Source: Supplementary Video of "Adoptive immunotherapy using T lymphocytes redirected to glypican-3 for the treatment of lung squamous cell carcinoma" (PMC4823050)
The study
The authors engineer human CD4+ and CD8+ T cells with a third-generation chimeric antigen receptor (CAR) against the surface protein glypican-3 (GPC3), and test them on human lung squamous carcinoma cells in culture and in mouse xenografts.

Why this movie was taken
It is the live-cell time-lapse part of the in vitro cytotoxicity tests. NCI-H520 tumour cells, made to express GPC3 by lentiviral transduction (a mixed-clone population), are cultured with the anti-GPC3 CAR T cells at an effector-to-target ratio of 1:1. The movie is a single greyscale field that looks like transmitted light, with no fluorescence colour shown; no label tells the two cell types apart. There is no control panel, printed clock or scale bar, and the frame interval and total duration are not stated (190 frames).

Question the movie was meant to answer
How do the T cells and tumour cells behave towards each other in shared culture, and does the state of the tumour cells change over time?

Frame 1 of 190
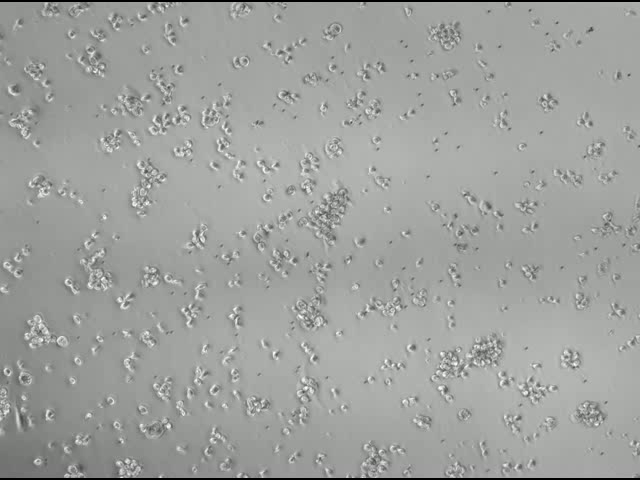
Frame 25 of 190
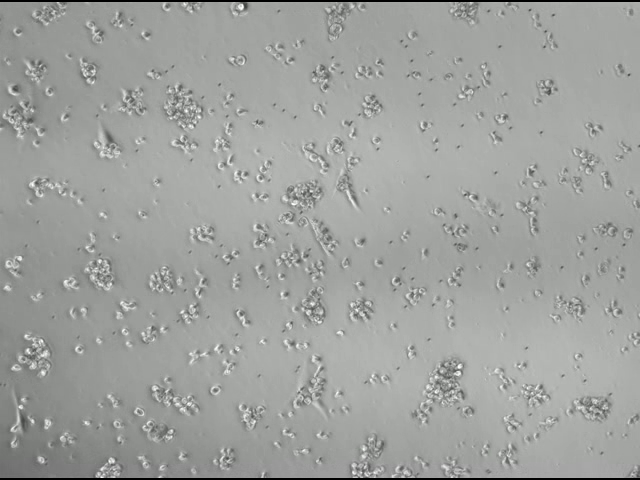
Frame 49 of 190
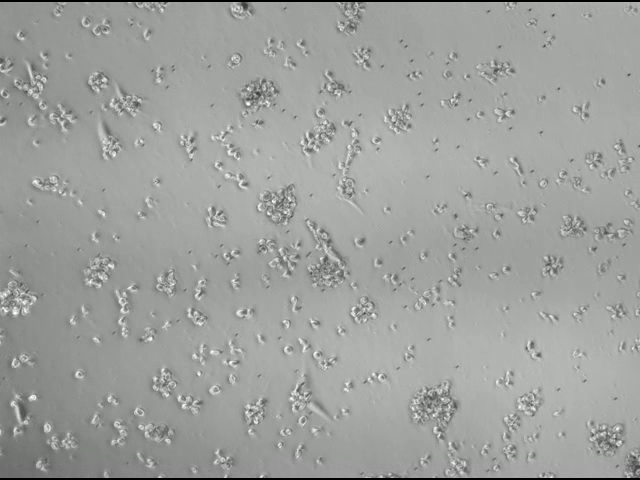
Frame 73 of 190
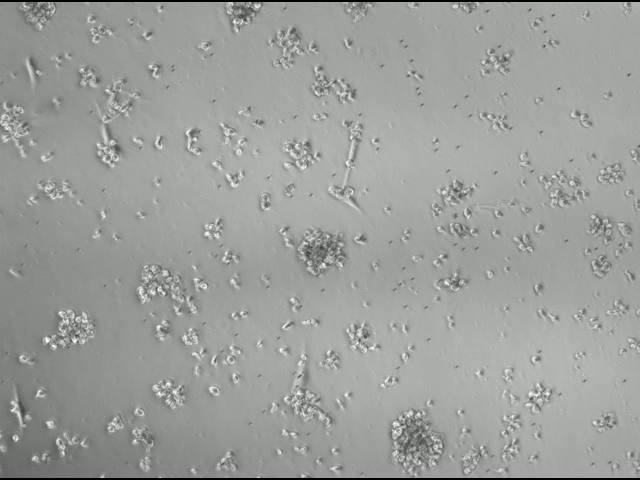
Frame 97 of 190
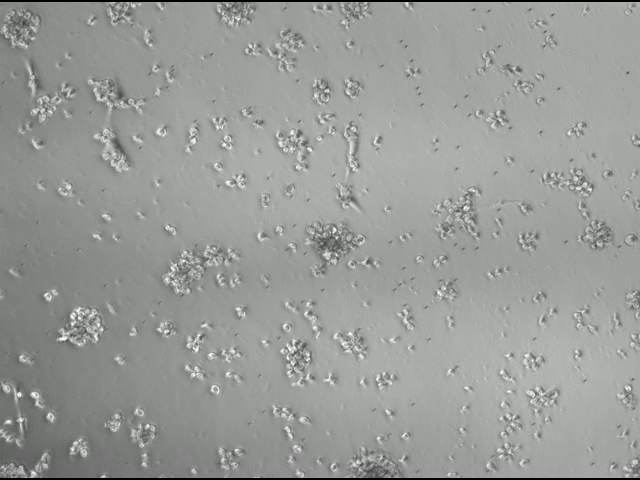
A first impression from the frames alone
A fixed, grainy presumed target shrinks, does not visibly re-spread, and later appears to be shifted sideways: a candidate death followed by corpse transport. In the sampled frames this body, with small cells on it, keeps almost the same place and breadth from frame 1 to about 65. It is clearly smaller by frame 71, then stays compact and nearly fixed to about frame 114. A similar grainy body next appears a few cell widths to the right (frames 119-125) and stays there to about frame 163. The notes recorded the shrinkage but did not follow its later fate. Unlike the lower-left and upper-left cells, it never visibly recovers a spread shape. Irreversible condensation followed by loss of anchorage would suit apoptosis under attached T cells, with the remains dragged by crawling cells. That is inference: a loosening T-cell clump, or a living cell that rounds and migrates, remains possible, and identity across frames 114-119 is not certain.

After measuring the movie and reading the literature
T-cell-covered target shrinks, moves, then is lost
One large cell-like body, covered with small presumed killer T cells, stays nearly in place for about 114 frames and becomes more compact, then moves sideways by about two body widths with the small cells still attached, and is gone after a huge cell clump passes; the movie cannot show whether it died or what moved it.

Death of this body is not shown and cannot be tested here: there is no viability or tumour label and no control movie. The claim I keep concerns 1 body; in four other candidate targets, sampled only, I did not see the sequence.

The first reader could not be sure that the grainy body before frame 114 is the one seen after 119. It is: it is visible in every frame between, in an almost empty patch, moving 6-12 pixels per frame, less than its own breadth. A ring-shaped neighbour does not move, so this is not drift.

Other parts need correcting. The body was not strictly fixed: at frame 61 it is jolted about 16 pixels, pinched into an hourglass and settles back, and at 69 it shifts and turns. This suggests a tethered object being tugged, though a push by passing cells is possible. The shrinkage by frame 71 is modest and partly a turn: the footprint falls from 612 at the start to 510 just before and 453 after, regrows to 529 as bright cells cover it, and is clearly smaller (353) only after the move. At 69-77 it is tapered and briefly spindle-like, so it never fully re-spreads in view, but it does change shape.

In frames 114-122 it travels 44 pixels net and parks, with small cells attached throughout. What moves it is unknown. If T cells pulled from in front, they should lead; they do so in only 1 of 9 frames. Pushing, tumbling among several cells, or slow crawling all remain. The distance proves little, since about 1% of eight-frame windows of similar clumps go as far.

At 168-169 the giant aggregate arrives, and afterwards the place is empty. By contrast, a spindle-shaped cell at lower left is still in place after the same aggregate has covered it. That fits a compact body with weak anchorage, but it is one against one, and dispersal rather than uptake is possible.

The paper says T cells gather until targets are completely lysed, then leave, and its supplement calls the deaths apoptotic, without tracking or a death marker. Here a remnant persists with cells attached. Carriage itself is known: CAR T clusters often lift tumour cells and carry them around (PMC6891905), and NK cells drag targets (PMC3945532). This is one unlabelled new example of a known kind. A decisive test is a tumour nuclear label with caspase-3/7 and membrane dyes plus control T cells, asking whether displacement precedes or follows death.

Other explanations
1. Living rounded tumour cell crawling by itself. For: tapered shapes at 69-77, smooth round edge at 115-127, lobes at 164-168; attached cells not leading; no recognised fragmentation. Against: net 3.6 px over 78-114, then one burst and parking again. About 25-30%. A live cell passively carried is a separate possibility and about as likely as a dead one.
2. T-cell clump loosening and moving. For: 43 of 3,790 eight-frame windows of similar-sized blobs net >=40 px, median 4 px (windows overlap, so far fewer independent events). Against: one large grainy smooth-edged body distinct from the bright small cells for over 100 frames. About 15-20%.
3. Two different bodies: excluded by the frame series. <3%.
4. Stage drift: neighbour stays at 0,0 px. <3%. Local flow or a push by a passing clump near the hop at 61 is not excluded.
5. Apparent shrinkage from reorientation or focus: true in part at 69-71; the smaller footprint after 114 also partly reflects fewer attached cells.

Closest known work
Nearest: PMC6891905 (opened in part), anti-BCMA CAR T cells on micropatterned tumour islands: 'The tumor cells are often lifted from the spots and carried around by the CAR T cell clusters'; clusters merge and envelop tumour cells. Same: lifting, carriage, envelopment. Differs: patterned MM.1s myeloma cells, fluorescence and an untransduced-T-cell control, versus 1 unlabelled candidate in an NCI-H520-GPC3 culture. Left as new: only the cell system and the order fixed -> compact -> displaced -> lost to an aggregate, in one object.
PMC3945532 (opened in part): NK cells occasionally 'dragged target cells along' after conjugation ended (data not shown).
PMC8410835 (opened in part): several CTL hits, reversible sublethal damage; attack is not the same as death.
PMC5059872 (opened in part): CTL detachment from dying targets in serial killing; no carriage found.
PMC7669268 (not opened; abstract opening): CTL swarming by homotypic chemokine signalling.
PMC10165398 (not opened; abstract opening): partial loss of substrate adhesion makes cells round up.

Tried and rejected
Against my reading: (1) attached cells do not lead the movement, so passive-carriage probability was lowered from 70 to 60%; (2) the displacement is not special, since similar-sized clumps sometimes move as far; (3) the step in size near frame 71 is small and the footprint regrows; (4) tapered shapes at 69-77 could mean a living cell; (5) none of four other candidate targets was seen to repeat the sequence in sampled frames.
Methods dropped: unseeded nearest-component tracking switched object after frame 60; dark-core area kept only as a trend; ring-cell template unreliable after about frame 130 (correlation about 0.5).
Drift tested and rejected.

